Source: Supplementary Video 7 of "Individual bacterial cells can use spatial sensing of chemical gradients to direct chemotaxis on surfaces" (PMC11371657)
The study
The authors use microfluidics, cell tracking and a fluorescent reporter to ask how surface-attached Pseudomonas aeruginosa, which move by pulling themselves along with type IV pili (twitching), sense gradients of the attractant succinate.

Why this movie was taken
It is one of 16 fields of view from alternating-gradient experiments, used to follow cells that are not moving. Cells are a pilT mutant expressing PilT-YFP (white/grey), a fusion to the pilus retraction motor. Dye in false-colour blue labels the medium without succinate; the dark side is supplied with medium containing 2 mM succinate. The arrow at the bottom points towards increasing succinate; the gradient's direction is switched by 180° during the movie. Flow runs from top to bottom. YFP images were taken about every 2.5 min; the printed clock runs from 0.0 to 52.5 min. The movie includes a pause, so some frames repeat, and any markers on cells were added by the authors. Scale bar 10 µm.

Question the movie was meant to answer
What happens to the distribution of PilT-YFP within stationary cells, relative to the gradient, around the time its direction is switched?

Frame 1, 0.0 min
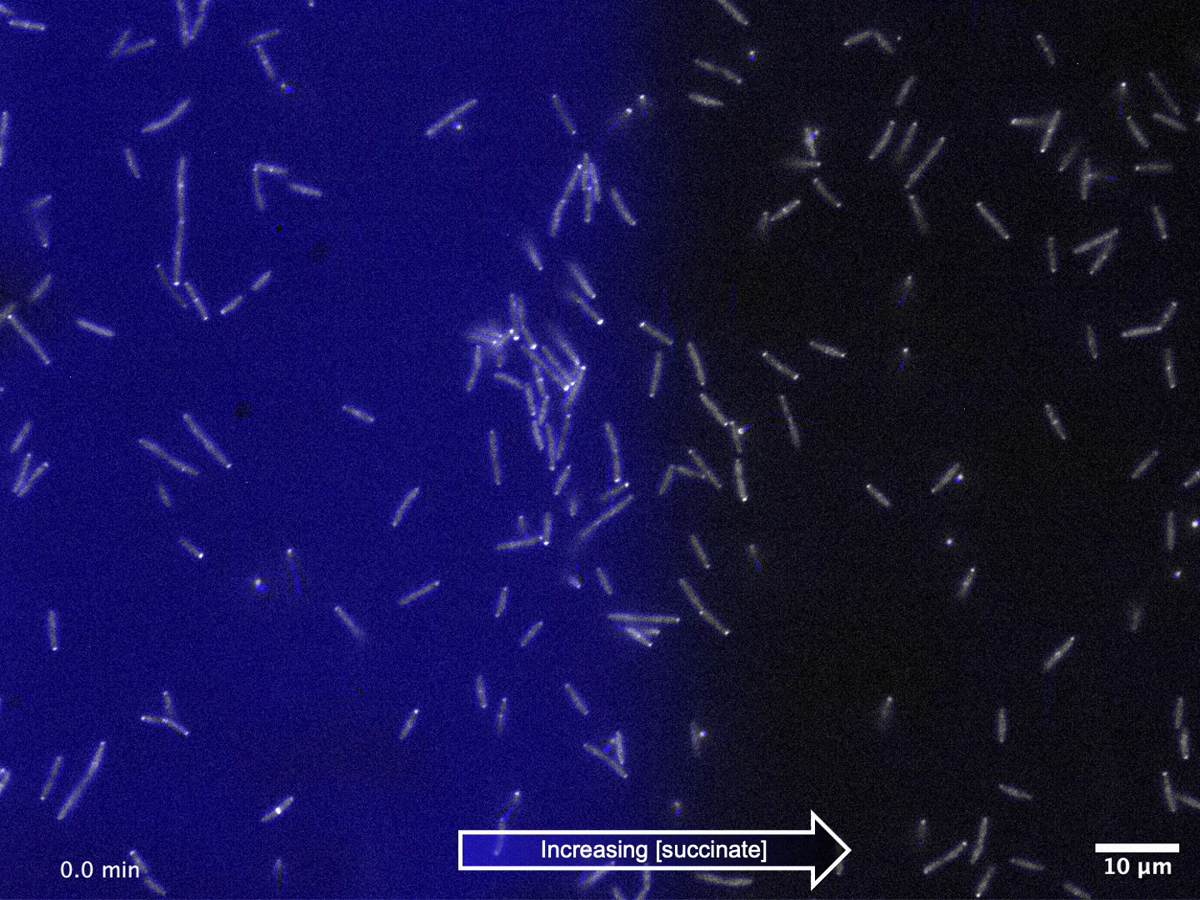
These Pseudomonas aeruginosa cells sit attached to the surface across a succinate gradient, with PilT-YFP spread through each rod and concentrated in small bright spots, mostly at the poles. Type IV pili work at the poles: from other work, PilB drives assembly and extension, while the ATPase PilT powers disassembly and retraction, which drags the cell forward. Which pole is active sets the direction of twitching, and a cell reverses by switching poles. PilT-YFP therefore reports where retraction motors gather, though not whether they are retracting pili.

In this frame many cells carry spots at both poles, some have one clearly brighter pole, and a few show a spot near mid-cell, possibly a future division site. The haze along the rods is probably unassembled or unbound motor.

Succinate rises from the dyed medium toward the undyed side, changing most steeply around the interface. Rods lying across that interface experience the largest difference between their two poles, while those aligned with the flow experience little. Farther away, bright poles face either way about equally. Of ten separable rods within 25 µm of the interface, however, seven have the clearly brighter pole up-gradient and none down-gradient, hinting that motor already gathers toward succinate where the gradient is steep. Switching the gradient will exchange the up- and down-gradient poles of a stationary cell, testing whether PilT relocates without movement.

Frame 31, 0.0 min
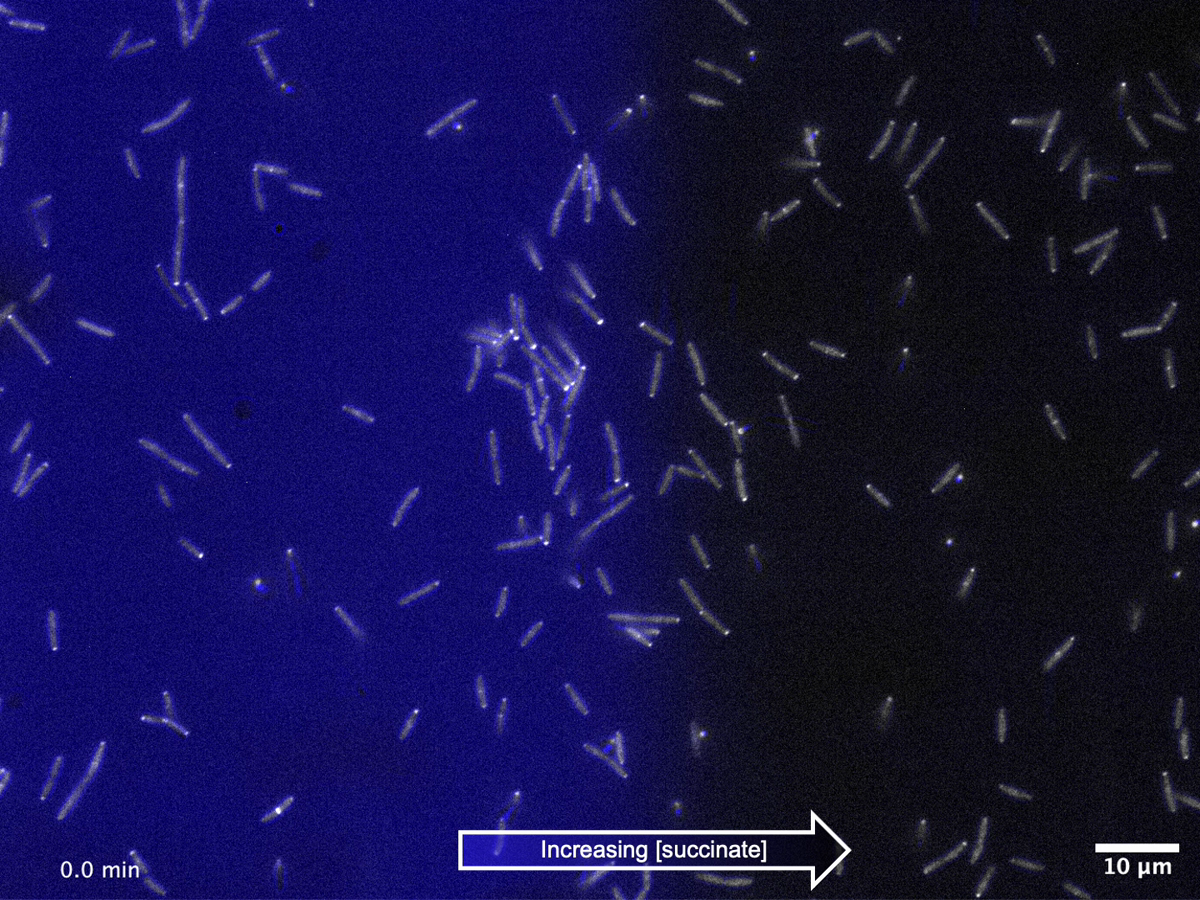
No biological time has passed: the clock still reads 0.0 min and the same exposure is being held, so every rod and every PilT-YFP spot is where it was. The unchanged spots therefore say nothing yet about whether the cells are stationary or whether their retraction motors stay at a given pole.

The starting state does offer one useful point. Because these cells are pilT mutants, the tagged protein should be their only PilT, so the polar spots and the haze along the rods together represent the whole motor pool rather than a labelled fraction mixed with untagged motor. If a pole brightens later, either motor already in the cell has been recruited there or new PilT-YFP has been made. A matching loss at the opposite pole would favour redistribution.

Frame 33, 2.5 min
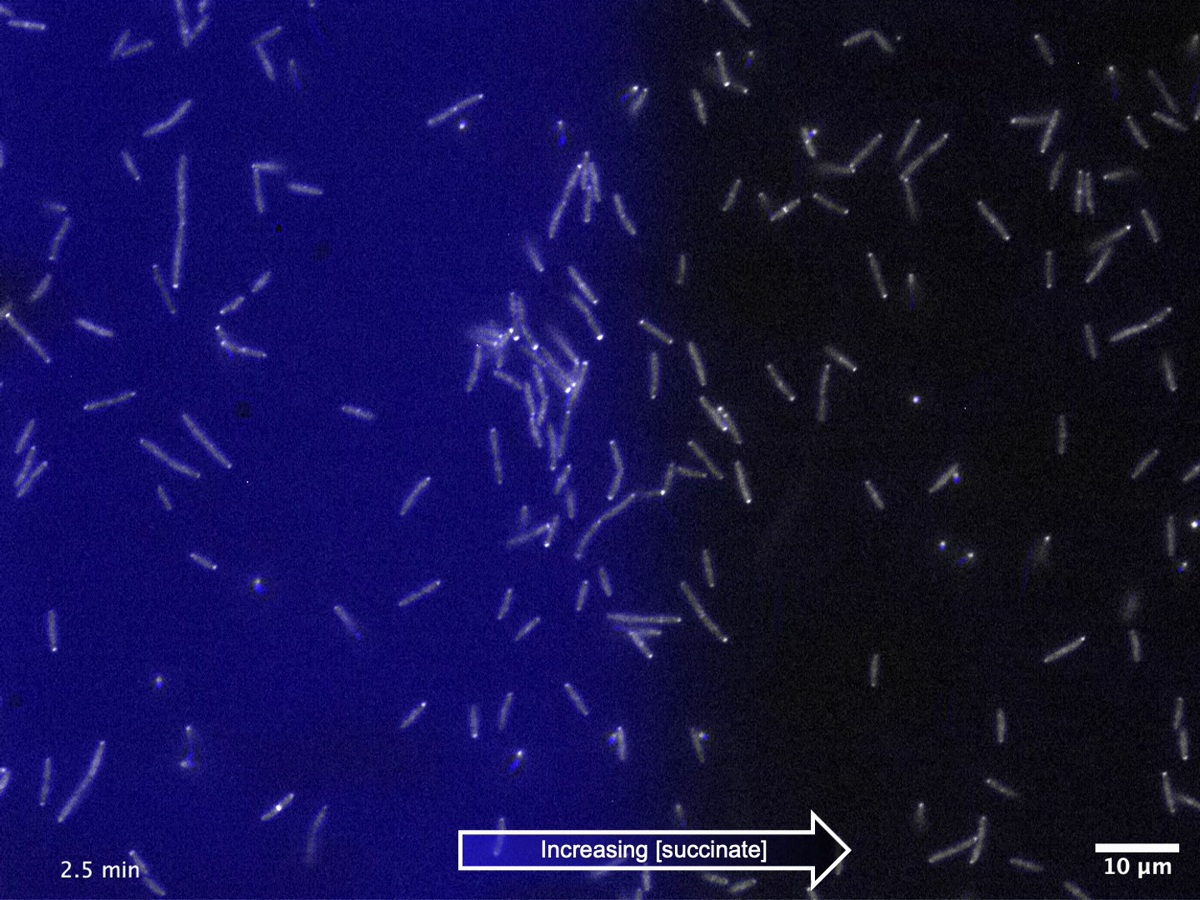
The surface population is now sorting itself into cells that hold their place and cells that move. Over 2.5 min, much of the crowded group at the interface and many isolated rods, including the long cell in the succinate-free medium, keep nearly the same position. Others shift, pivot or vanish from their spot, while new rods appear. One end-to-end pair on the succinate side straightens. Cells lacking PilT normally cannot twitch, so some of this movement probably reflects retraction powered by the fusion, though flow, detachment and arrivals also contribute, and the interval is too long to trace every cell.

Among cells that stayed, most PilT-YFP spots remain at the same poles, with only modest brightness changes that one interval cannot separate from fluctuation. A motor pool can therefore persist at a pole without carrying the cell forward. The gradient has not switched, so this is baseline behaviour. The up-gradient tilt near the interface holds: six of nine separable rods there are clearly brighter at the up-gradient pole and one at the other, while distant rods are evenly split.

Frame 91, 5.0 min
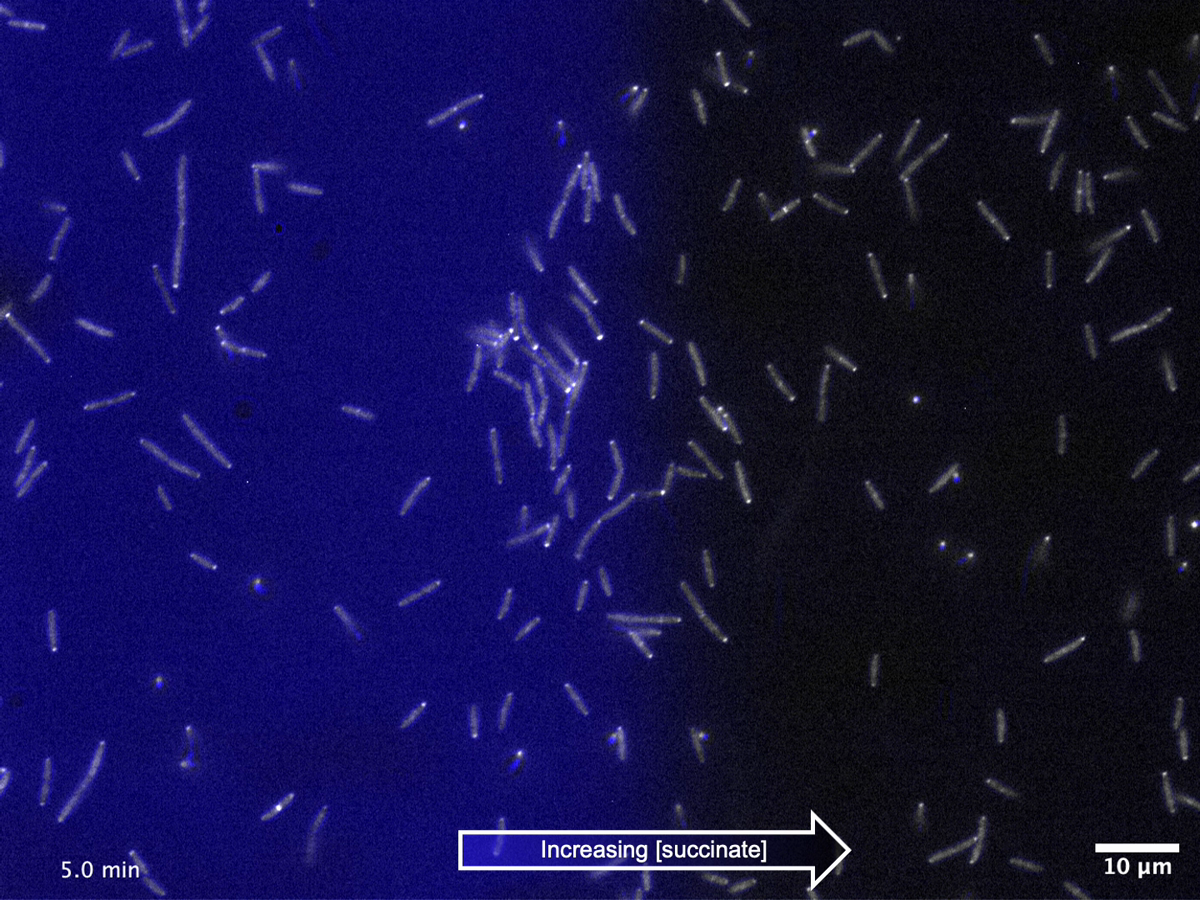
The clock advances to 5.0 min, but the cells are not seen anew: every rod, blur and PilT-YFP spot is the 2.5 min exposure shown again. The apparent stillness therefore says nothing about whether the cells are stationary, whether twitching has paused, or whether motors stay at their poles. The next new view will span 5 min of cell behaviour rather than 2.5.

The repeated exposure does show how attached cells sit. Some rods are anchored by one sharply focused pole while the rest of the body blurs away from the surface, so their two motor pools cannot be compared fairly. Rods lying flat keep both poles in focus and are the ones to follow.

Motor found at a pole is probably held in a balance of binding and leaving, perhaps by pilus machinery or polar scaffold proteins, but testing that needs a fresh exposure.

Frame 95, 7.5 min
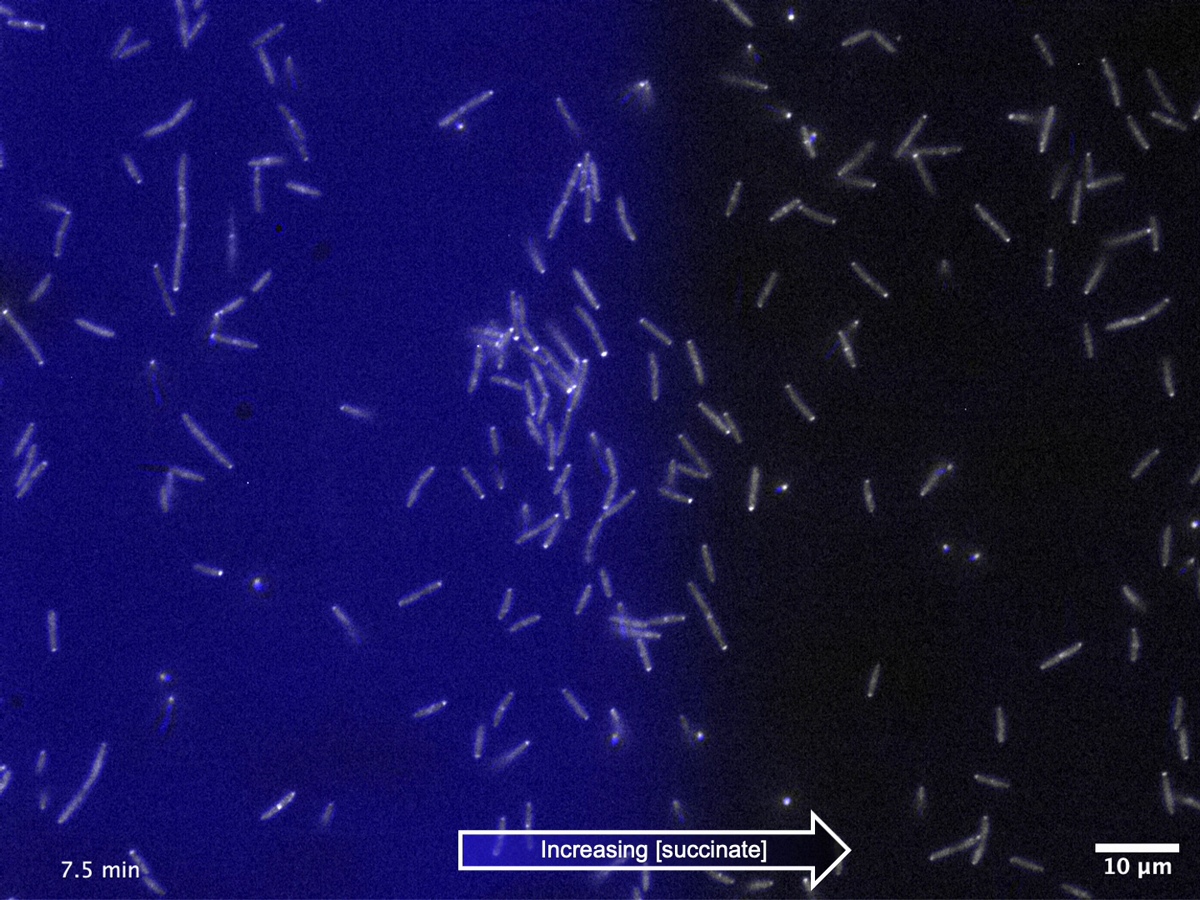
The attached population keeps reshuffling while many cells stay fixed, in a fresh view that spans the 5 min since the last real exposure at 2.5 min. At the interface an end-to-end chain has come apart: its linking rod is gone from the gap, and a similar rod now lies on the succinate side of the chain's upper member, perhaps after swinging round. On the succinate side, several rods pivot, shift by less than a body length, leave or arrive, while much of the crowded group barely moves. Such movement is compatible with pili attaching and releasing, powered by the fusion, but flow and reattachment could also explain it.

Cells that stayed mostly keep their bright poles, so neighbours' movement does not reset their motor pools. A long rod near the interface shows a PilT-YFP spot at a slightly kinked mid-cell, probably a division site where new poles are forming. The gradient still points the same way. Near the interface, seven of ten separable rods are clearly brighter at the up-gradient pole and none at the other, while distant rods show no preference.

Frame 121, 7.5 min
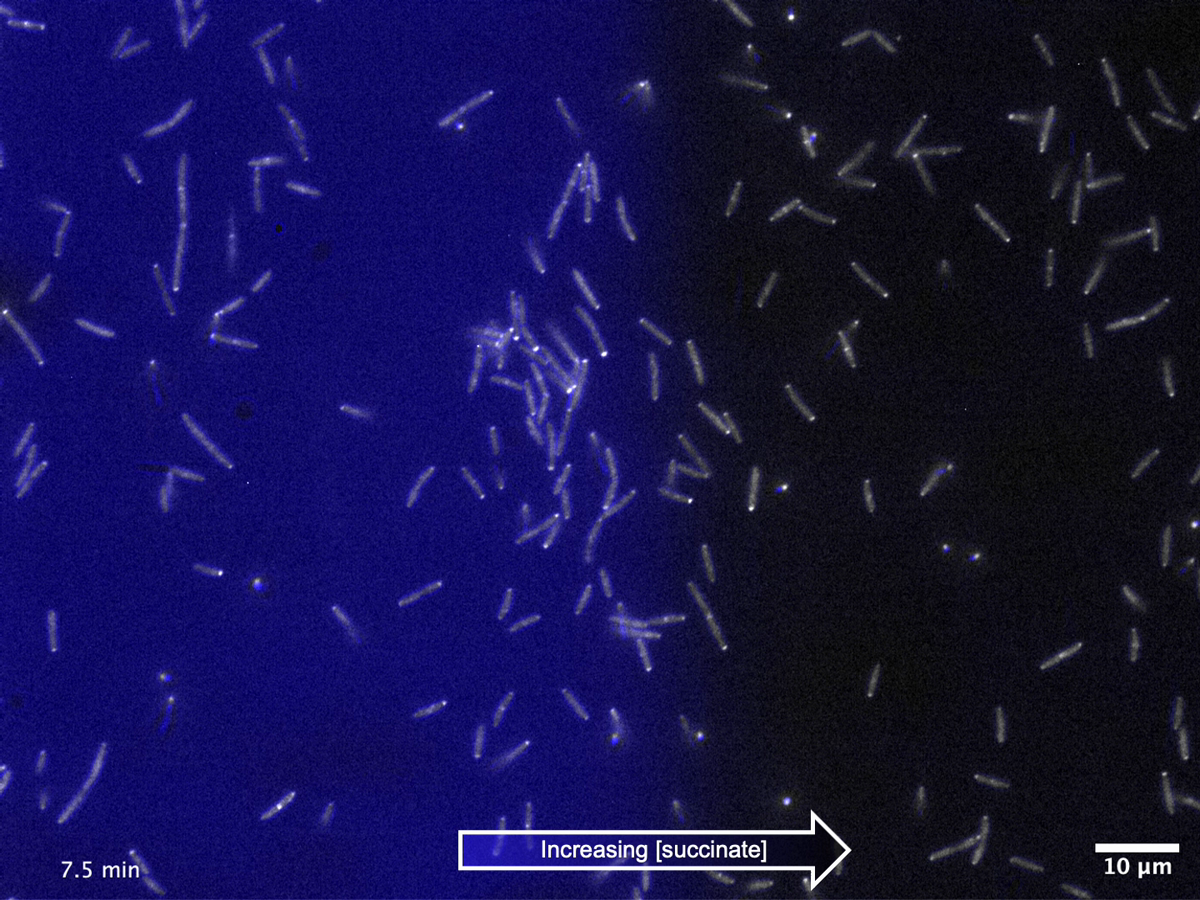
No biological time has passed: the clock still reads 7.5 min and the same exposure is held, so the unchanged rods and PilT-YFP spots add no evidence that motors stay at their poles.

The held view does help show which cells can answer the question. Rods lying flat have two separable poles, so their motor pools can be compared up- and down-gradient. The compact bright dots on the succinate side, with no visible rod, are probably cells standing upright on one pole. Their brightness may come from looking down the whole cell rather than from strong PilT recruitment, and debris is another possibility. Half-blurred rods pose a similar problem, because a tilted-up pole looks dim even if it holds as much motor. A real response to the coming switch should therefore appear in flat, stationary rods as one pole gaining PilT-YFP relative to the other.

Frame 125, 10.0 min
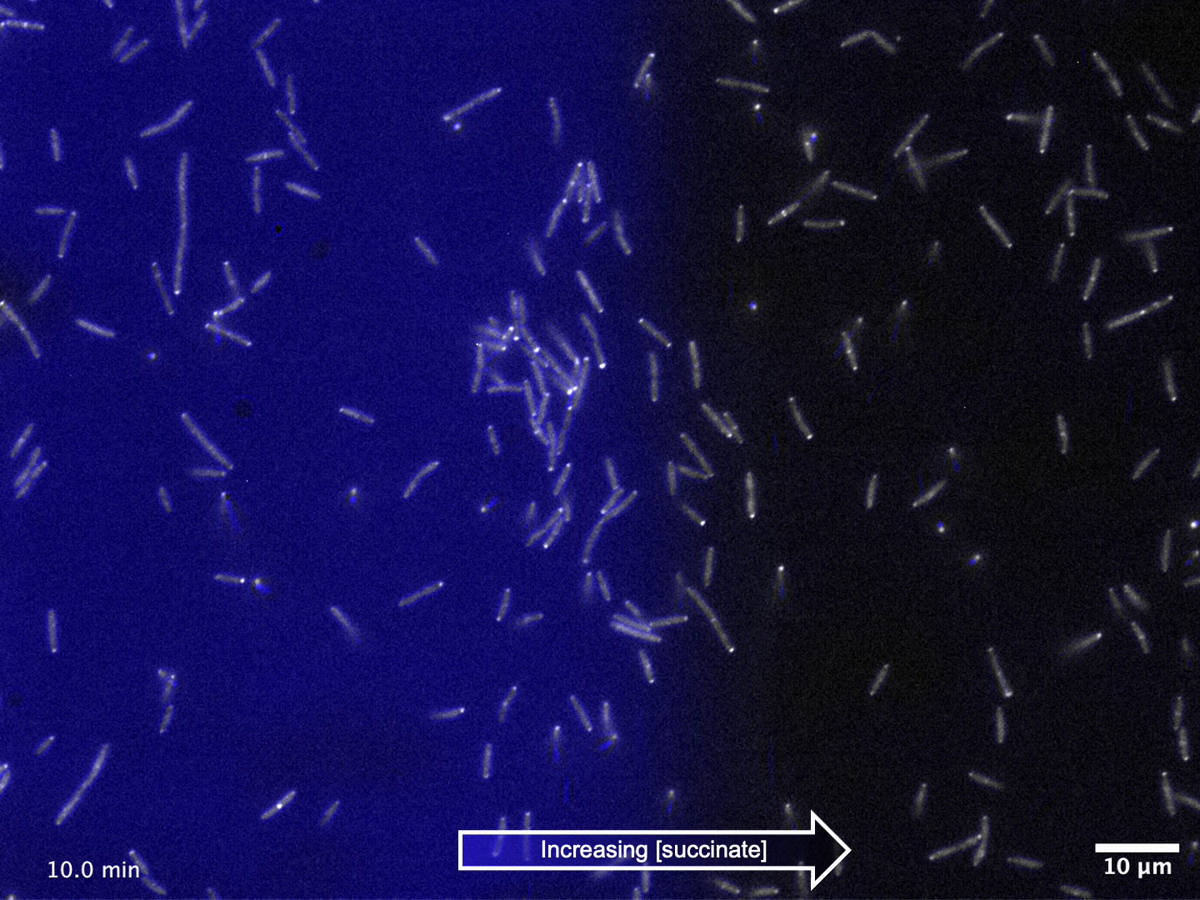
Short, local rearrangements continue among the attached cells, while the unchanged interface means they still sense the original gradient. On the succinate side, a pair that met end to end has separated: one rod stays near its place as others take up new angles beside it. A nearby flat rod turns and shifts by about half a length downstream, keeping its bright pole in front. Flow could push cells this way, so this does not establish PilT-YFP-powered retraction.

Several tethered rods have a bright upstream end and a blurred body trailing downstream, probably held by one pole. In the succinate-free medium, two compact spots give way to short rods, supporting the earlier idea that some spots are upright cells.

Most of the crowded group stays put and keeps its main spots, including one very bright pole at its edge. PilT pools can thus persist for minutes in stationary cells. Near the interface the up-gradient tilt continues, though more weakly: four separable rods are clearly brighter up-gradient and one down-gradient.

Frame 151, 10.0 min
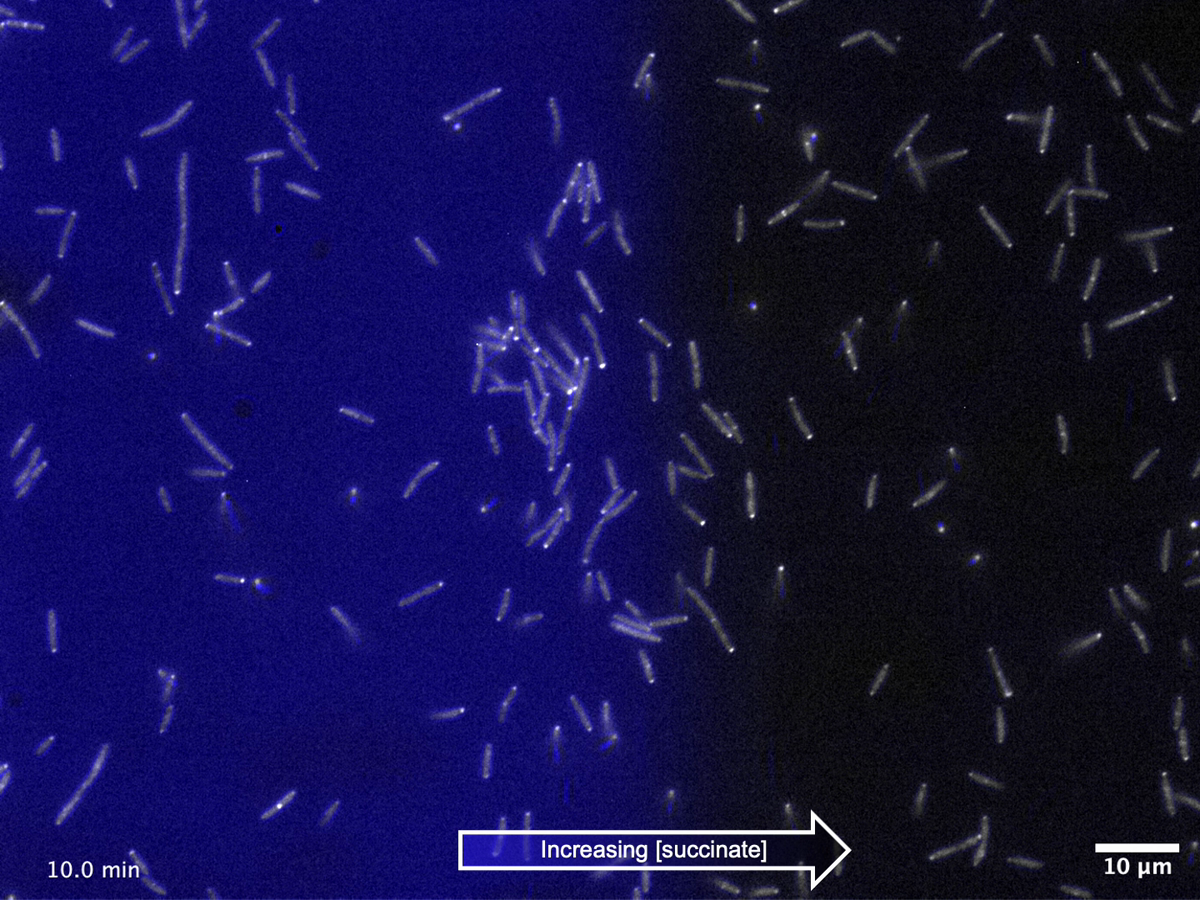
No biological time has passed: the clock still reads 10.0 min and the same exposure is held, so the unchanged rods and PilT-YFP spots add nothing about how long motors stay at a pole.

The held view does show that some cells divide their motor pool between more than two sites. A short rod in the succinate-free medium has its brightest PilT-YFP spot near mid-cell, and a long rod well inside the succinate side has one along its length as well as a spot at one pole. These are probably late-dividing cells, in which motor is gathering where the daughters' new poles form, although two rods touching end to end would look similar. In such cells, a pole could gain or lose PilT because of division rather than succinate, so non-dividing rods across the interface will give the cleaner test once the gradient switches.

